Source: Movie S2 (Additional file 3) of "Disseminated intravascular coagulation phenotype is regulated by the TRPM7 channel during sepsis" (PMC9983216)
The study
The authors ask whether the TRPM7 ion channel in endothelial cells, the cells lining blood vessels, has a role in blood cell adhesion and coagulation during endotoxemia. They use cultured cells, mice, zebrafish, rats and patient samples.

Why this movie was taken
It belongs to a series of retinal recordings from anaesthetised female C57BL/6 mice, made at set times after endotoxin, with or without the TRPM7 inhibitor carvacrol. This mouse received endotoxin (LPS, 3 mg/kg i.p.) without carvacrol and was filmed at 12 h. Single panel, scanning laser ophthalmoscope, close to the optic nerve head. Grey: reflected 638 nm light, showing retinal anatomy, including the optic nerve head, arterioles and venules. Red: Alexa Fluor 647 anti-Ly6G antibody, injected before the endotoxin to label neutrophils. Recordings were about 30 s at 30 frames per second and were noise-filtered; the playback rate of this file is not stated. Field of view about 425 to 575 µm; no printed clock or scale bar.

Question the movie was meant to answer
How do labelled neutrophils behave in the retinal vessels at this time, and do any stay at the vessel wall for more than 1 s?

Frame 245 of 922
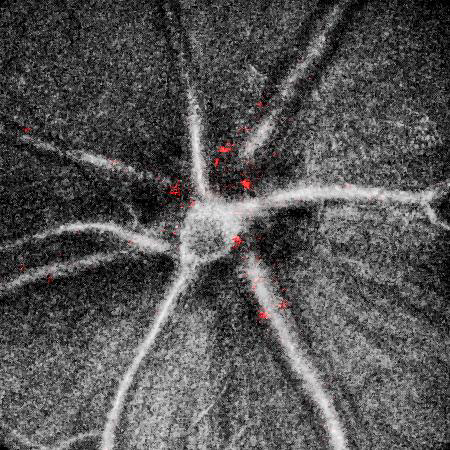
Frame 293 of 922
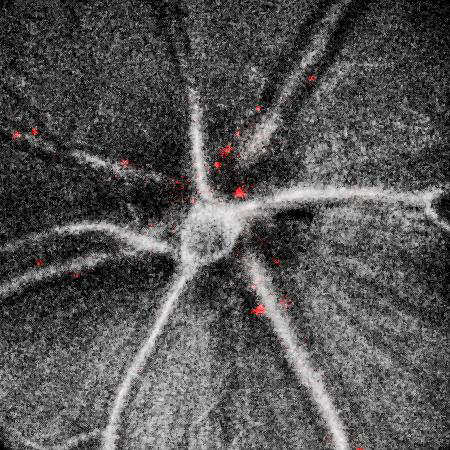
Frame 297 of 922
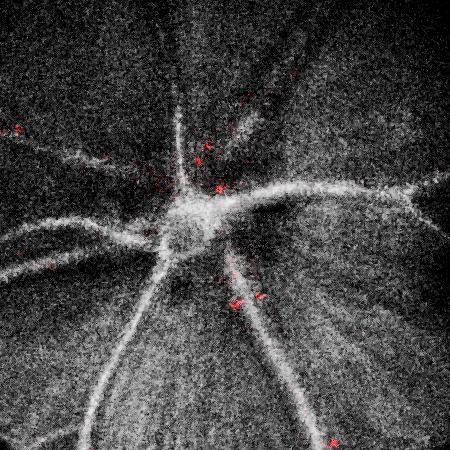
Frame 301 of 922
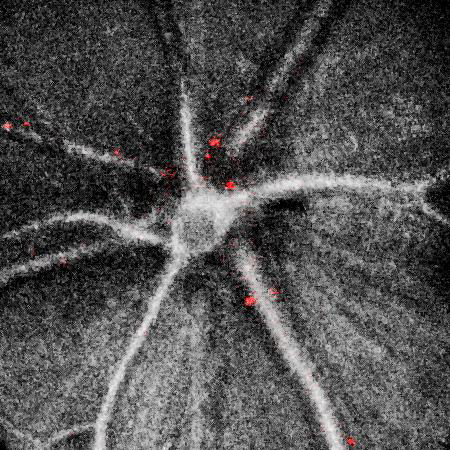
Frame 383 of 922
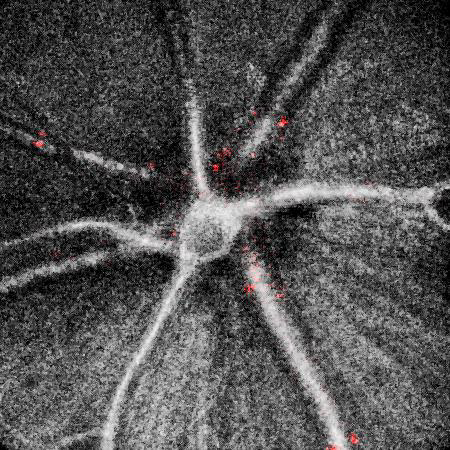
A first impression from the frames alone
Three successive neutrophils brake or appear at nearly the same wall site. Seen: a neutrophil caught near frame 185 moves quickly, then slows to a creep at one place (about 211-263). A second, arriving some 13 s later if 922 frames span 30 s, spurts through the stretch just upstream (about 526-579) and nearly halts at almost the same place (605-641). Near frame 894 a third labelled spot first appears there. The notes treated these as separate cells with temporary halts. Inference: the vessel wall may carry a fixed adhesive patch, or local flow may be slow, with a less sticky stretch upstream. A bend into depth could give the same apparent slowing. This partly competes with the notes' view that braking belongs to each cell.

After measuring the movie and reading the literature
Neutrophils slow at one retinal vein spot
In one inflamed mouse retina, two of two white blood cells followed through the same spot on a vein wall, about 12 seconds apart, slowed there within a fraction of a cell width, and a third faint one slowed close by; the cause, vessel shape, a sticky patch or coincidence, could not be tested.

First, what is missing. Depth, blood flow and adhesion molecules at the site cannot be read from this file, and the geometry control I could run went against a special shape here. The cause is untested.

The observation itself holds. After registration (local residual 0.1 px or less), 2 of 2 neutrophils followed through one spot on the right wall of the upper-right venule slowed there. Cell A comes in fast, probably the spot seen 45 px upstream one decoded step earlier, and brakes to 0.16-0.18 px/frame at (248,181). Cell B, already rolling, spurts to 0.7-0.8 px/frame and then slows to 0.11 px/frame at (250,181). Faint cell C appears at frame 887, not 894, and slows within one cell length, but the movie ends. No other bright cell occupies the site. These are slow rollers, not arrested cells.

Over 36 px the A and B speed curves agree (r=0.86, detrended 0.75) better than nearly all windows from other walls (p 0.004-0.048, uncorrected), while same-wall pairs elsewhere average r=0.05. So there is no general map of sticky wall, only this site. Against it: two full passages; a coarser, partly failed tracker gave p=0.12; small shifts still correlate at 0.74-0.79; other tracks brake as hard; and B was also slow just upstream for about 100 frames. A breath rhythm does not explain A and B, though C partly falls in a slightly slow phase.

Why this place? In the 3 h movie of apparently the same eye, neutrophil signal along this venule widens from 28 to 36 px and about triples in integrated strength up to this level, as if the vessel widens or turns down. But the lower venule shows a similar rise without a shared brake, so it may be disc entry or focus in general. Slant alone, about 0.6-fold, is too little for a 3-5-fold fall. Vessel shape stays the best guess at about 45%; chance with ordinary capture about 25%; a sticky patch about 20%.

It did not repeat: two movies have no slow cells, and two rollers on one wall in the 12 h carvacrol movie share no dip (r=0.25).

The paper counts interactions over 1 s by eye; I found no speed by position. Leukocytes favouring venule expansions (PMC6008471) and neutrophils reusing sites (PMC6456621; PMC10407253) are known. What remains is a matching speed curve in two cells at one site: a tentative small case, not evidence for a patch.

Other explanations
1. Chance overlap plus ordinary capture, about 25%. For: only two full passages; B has other dips; other tracks brake as hard (best ratios 4.8, 4.2, 3.3, 3.0 against 3.4 and 2.5 for B and A); a 12 h carvacrol cell brakes on arrival far from the disc (0.42 to 0.08 px/frame). Against: shared curve, p=0.004-0.048 uncorrected.

2. Fixed adhesive patch, about 20%. For: same site, and B's spurt just upstream. Against: no molecular evidence; no shared curve on other walls; B was also slow upstream. Not separable from geometry here.

3. Foreshortening alone, about 5%. The last 1.65-fold rise in 3 h signal (433 to 715), read as path length, gives a slant factor of about 0.6, against a 3-5-fold fall in speed (0.50 to 0.09-0.14 px/frame) with later recovery.

4. Breath timing, below 5%. For: A and B both slowed about 90-130 frames after a breath; C's slowing (about 45-75 frames after) partly overlaps a phase when other walls are slightly slow (0.89 at 40-60 frames). Against: other walls are not slow at 80-140 frames (1.02-1.10), and B did not brake after the previous breath.

5. Registration, focus or display artefact, below 3%: drift 0.1 px or less; peak brightness rises through the site and falls only after s about 145.

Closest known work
Nearest: PMC6008471 (opened at passages): in inflamed pial vessels in vivo, leukocytes adhere preferentially after vessel expansions. Same: cells held where a venule may widen. Differs: firm adhesion, brain, microfluidic devices; no repeated rolling profile. Left as new: two successive rolling neutrophils with a matching speed curve at one retinal venule site near the disc, n=2 plus one partial.

PMC6456621 (opened at passages): three or more neutrophils crossing at one hotspot, 1-2 per 100 um of venule. Differs: transmigration, cremaster.

PMC10407253 (opened at passages): in a flow assay, second-wave neutrophils adhere near first-wave ones. Differs: in vitro, adhesion and transmigration; here A did not stop.

PMC2569143 (opened at passages): retinal leukocyte rolling after LPS by scanning laser ophthalmoscope, counted two disc diameters from the disc; no positional speeds in the passages returned.

PMC6107195 (abstract opening only): patterned leukocyte adhesion in curved channels, in vitro.

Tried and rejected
An automatic tracker lost two faint cells and crashed; its A-B r of 0.89 (shift p=0.015) is not relied on. A path-finder ran through several wrong tracks and gave p=0.12; waypoint-guided centroid tracks replaced it, a choice made after seeing its failed tracks, so the p values are indicative only. Breath phase was redone on the good tracks. Clustering of capture points was dropped: cells on this wall appear at s about 0, 50, 108 and 122. An in-plane kink at the site was not claimed: seen weakly in B, not in A. The 3 h widening was checked on two more venules and is not special to this one.

